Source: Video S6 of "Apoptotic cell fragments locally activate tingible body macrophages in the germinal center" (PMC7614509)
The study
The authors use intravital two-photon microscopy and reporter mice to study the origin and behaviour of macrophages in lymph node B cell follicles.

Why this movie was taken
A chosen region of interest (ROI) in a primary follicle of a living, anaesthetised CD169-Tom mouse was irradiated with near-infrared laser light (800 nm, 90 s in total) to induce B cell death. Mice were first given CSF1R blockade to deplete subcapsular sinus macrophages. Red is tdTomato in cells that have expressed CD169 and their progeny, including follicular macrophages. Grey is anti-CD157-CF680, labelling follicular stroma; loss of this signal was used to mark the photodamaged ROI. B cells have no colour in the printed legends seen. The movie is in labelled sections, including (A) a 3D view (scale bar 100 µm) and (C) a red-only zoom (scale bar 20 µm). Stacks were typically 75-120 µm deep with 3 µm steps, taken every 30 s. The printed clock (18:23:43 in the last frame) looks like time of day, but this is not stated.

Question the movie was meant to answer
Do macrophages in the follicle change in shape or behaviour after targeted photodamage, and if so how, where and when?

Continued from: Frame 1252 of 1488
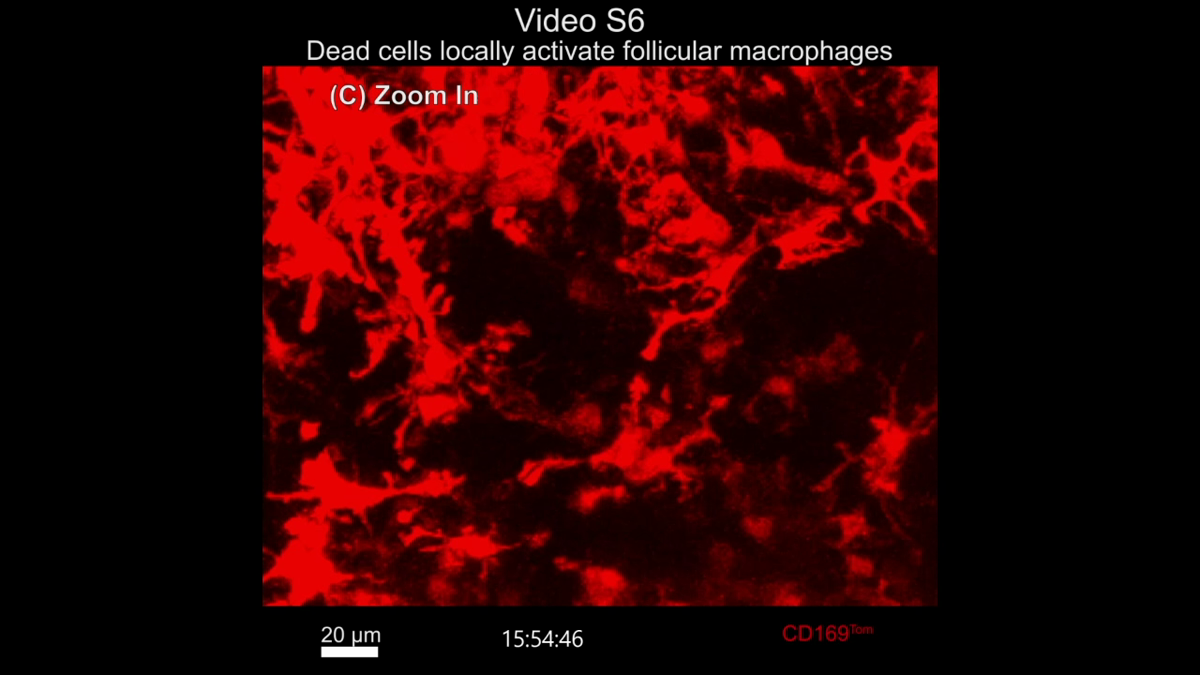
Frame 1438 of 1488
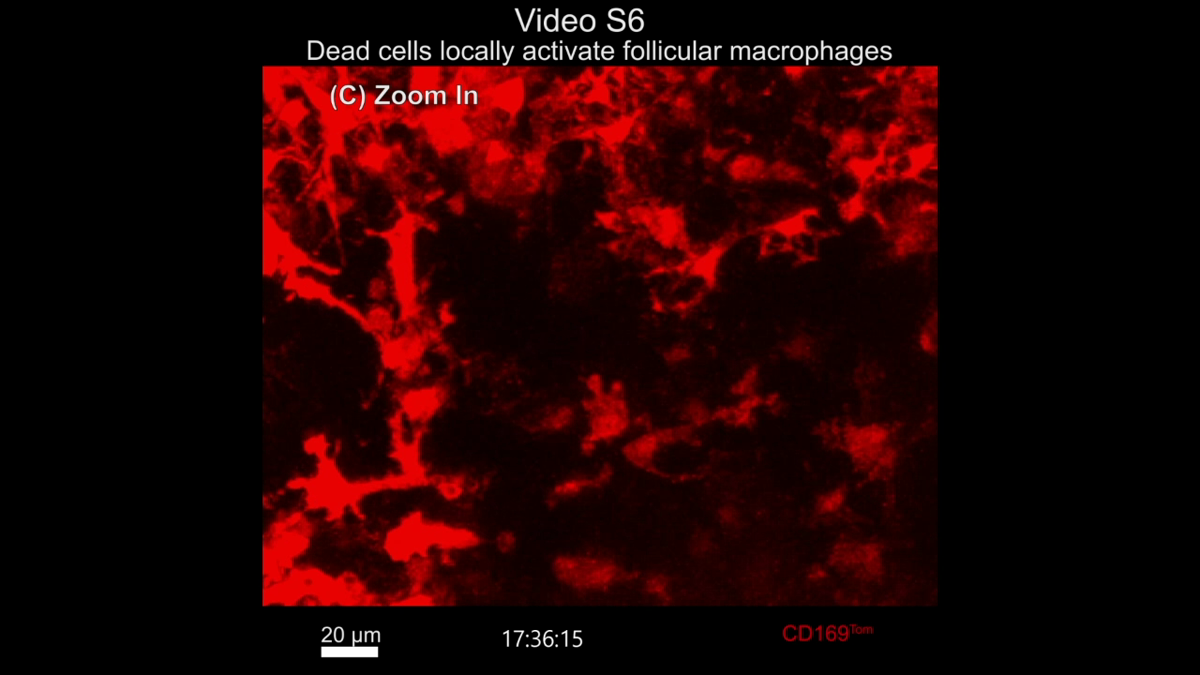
Macrophages probe the lesion from several sides in turn, with thin arms that enter, change their tips and withdraw while most bodies stay at the border. From the upper border a slender process slants into the pocket by 15:56. It pulls back around 16:05–16:10, extends again to about 30 µm with a swollen, bent tip at 16:13–16:15, and is a stub by 16:22. From the far side, branched cells reach inward from about 17:00. A process, marked by the authors at 17:16, extends about 15 µm deeper than at 17:04, its tip passing from branched to blunt and back. Its tip draws back about 15 µm between 17:16 and 17:23, while its neighbours are still sharp and hardly dimmer, so this is real retraction, before the general fading by 17:36. It probably explains the pieces I described there. Both cycles look like actin-driven searching for corpses or debris.

The star-shaped cell keeps a pocket-facing arm of 25–30 µm until about 16:05, and shorter inward processes come and go until at least 17:26, so it doesn't simply disengage. Its trunk keeps remodelling and is joined by a margin-side arm. The cell toward the dense CD157 zone shortens its long arms and grows blunt, pocket-facing knobs. Beside it, a curved profile surrounds a dark space at 17:36, but engulfment remains unproven.

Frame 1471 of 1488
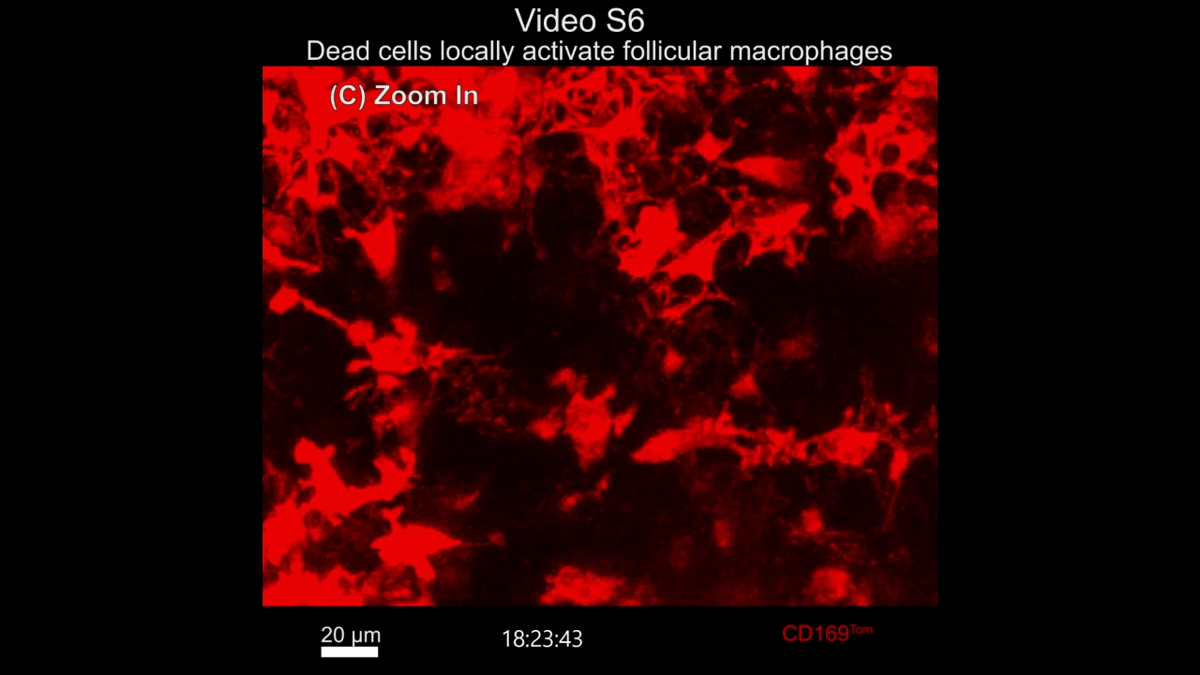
A macrophage at the pocket's margin-facing border carries out another clear cycle of directed probing. After another refocusing restores depth by 17:53, the cell at the trunk's base sends a thick arm roughly 20 µm along the pocket's lower border by 18:00. The arm lengthens and tapers by 18:06, turns blunt and forked by 18:10, and by 18:23 is reduced to short lobes with a thin spike. Nearby cells stay sharp, so this probably reflects actin-driven extension and partial retraction. Meanwhile the trunk shrinks to a wedge and loses contact with the base, supporting two cells in contact.

Toward the dense CD157 zone, the compact cell keeps reshaping its knobs while its body stays put. The neighbouring curved profile returns as a solid elongated body once depth recovers, so I'd withdraw it as a hint of engulfment.

A faint, lobed tdTomato body persists inside the pocket from 18:00, perhaps a fragment or deeper process. Even so, the core remains largely empty: the response is local probing from its border, without visible mass recruitment or proven corpse uptake.

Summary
A primary follicle is a crowd of B cells moving over CD157-positive stroma, with CD169-lineage macrophages spaced among them as branched, largely stationary sentinels. Before damage (13:54–14:26) these cells already bore long, knobbed, changing arms, so surveillance was active at rest. The movie then shows no new post-damage tissue until about 15:02; the ROI is drawn on a held 14:26 image, and an image stamped 15:00 still looks undamaged. Across that gap CD157 in the ROI fell in one step from about 0.6 to 0.42 of its surroundings, leaving a pocket that partly overlapped an earlier gap. Bordering macrophages then probed it from different sides. The star-shaped cell pushed an arm of about 30 µm inward by 15:44. A process from the upper border entered from 15:56 and was a stub by 16:22. A far-side process reached in from about 17:00 and drew back by 17:23, and a thick border arm extended at 18:00–18:06, then shortened by 18:23. Most bodies stayed at the border and the core remained largely empty. This probably reflects actin-driven searching for corpse signals; B cell death and uptake weren't visible.

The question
Partly. After damage, bordering macrophages extended, retracted and redirected processes, some into the pocket, for about three hours without mass recruitment. The onset can't be timed, because the moment of irradiation within the gap isn't shown. The clearest evidence is in the tdTomato-only zoom: frames 1246–1252 (star-shaped cell), 1255–1300 (upper-border process), 1339–1429 (far-side process) and 1444–1471 (border arm); frames 1060–1114 give the baseline. In mouse cornea, resident macrophages near laser microdamage extend projections toward it within minutes, and these plateau at about 30 minutes and stay stable for 2–3 hours (PMC9939765); the probes here instead come and go. The movie doesn't establish that dead cells were the trigger. Outlines near the lesion did not turn over clearly faster than those of distant cells, and long arms occurred at baseline. Repeated depth changes, unlabelled B cells and the lack of a sham-irradiated region leave the size, locality and cause of the response uncertain.

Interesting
1. Probes entered the pocket from different sides in turn, each lasting roughly 20–30 minutes before withdrawing. Macrophages may share a small lesion by sampling and then yielding, or each may leave once nearby debris is gone. Confidence is moderate for the sequence, low for its cause. Label B cells and a death marker, then track every process tip in three dimensions against sham-irradiated regions.

2. CD157 contrast in the pocket dropped abruptly with damage, then rose to near its earlier level by about 17:00, although refocusing changed the view. Stromal processes may have spread back into the space, or strands at other depths may be showing through. Confidence is moderate for the contrast, low for regrowth. Use a genetic stromal reporter and compare matched depths over time.

3. Far-side macrophages formed a lattice around dark spaces of about 10 µm that persisted between refocusings (frames 898–1015; similar spaces in 1471). It could keep one cell in contact with many lymphocytes. Confidence is moderate for the lattice, low for function. Label lymphocytes, image at higher axial resolution, and disrupt macrophage actin to test whether corpse capture slows.

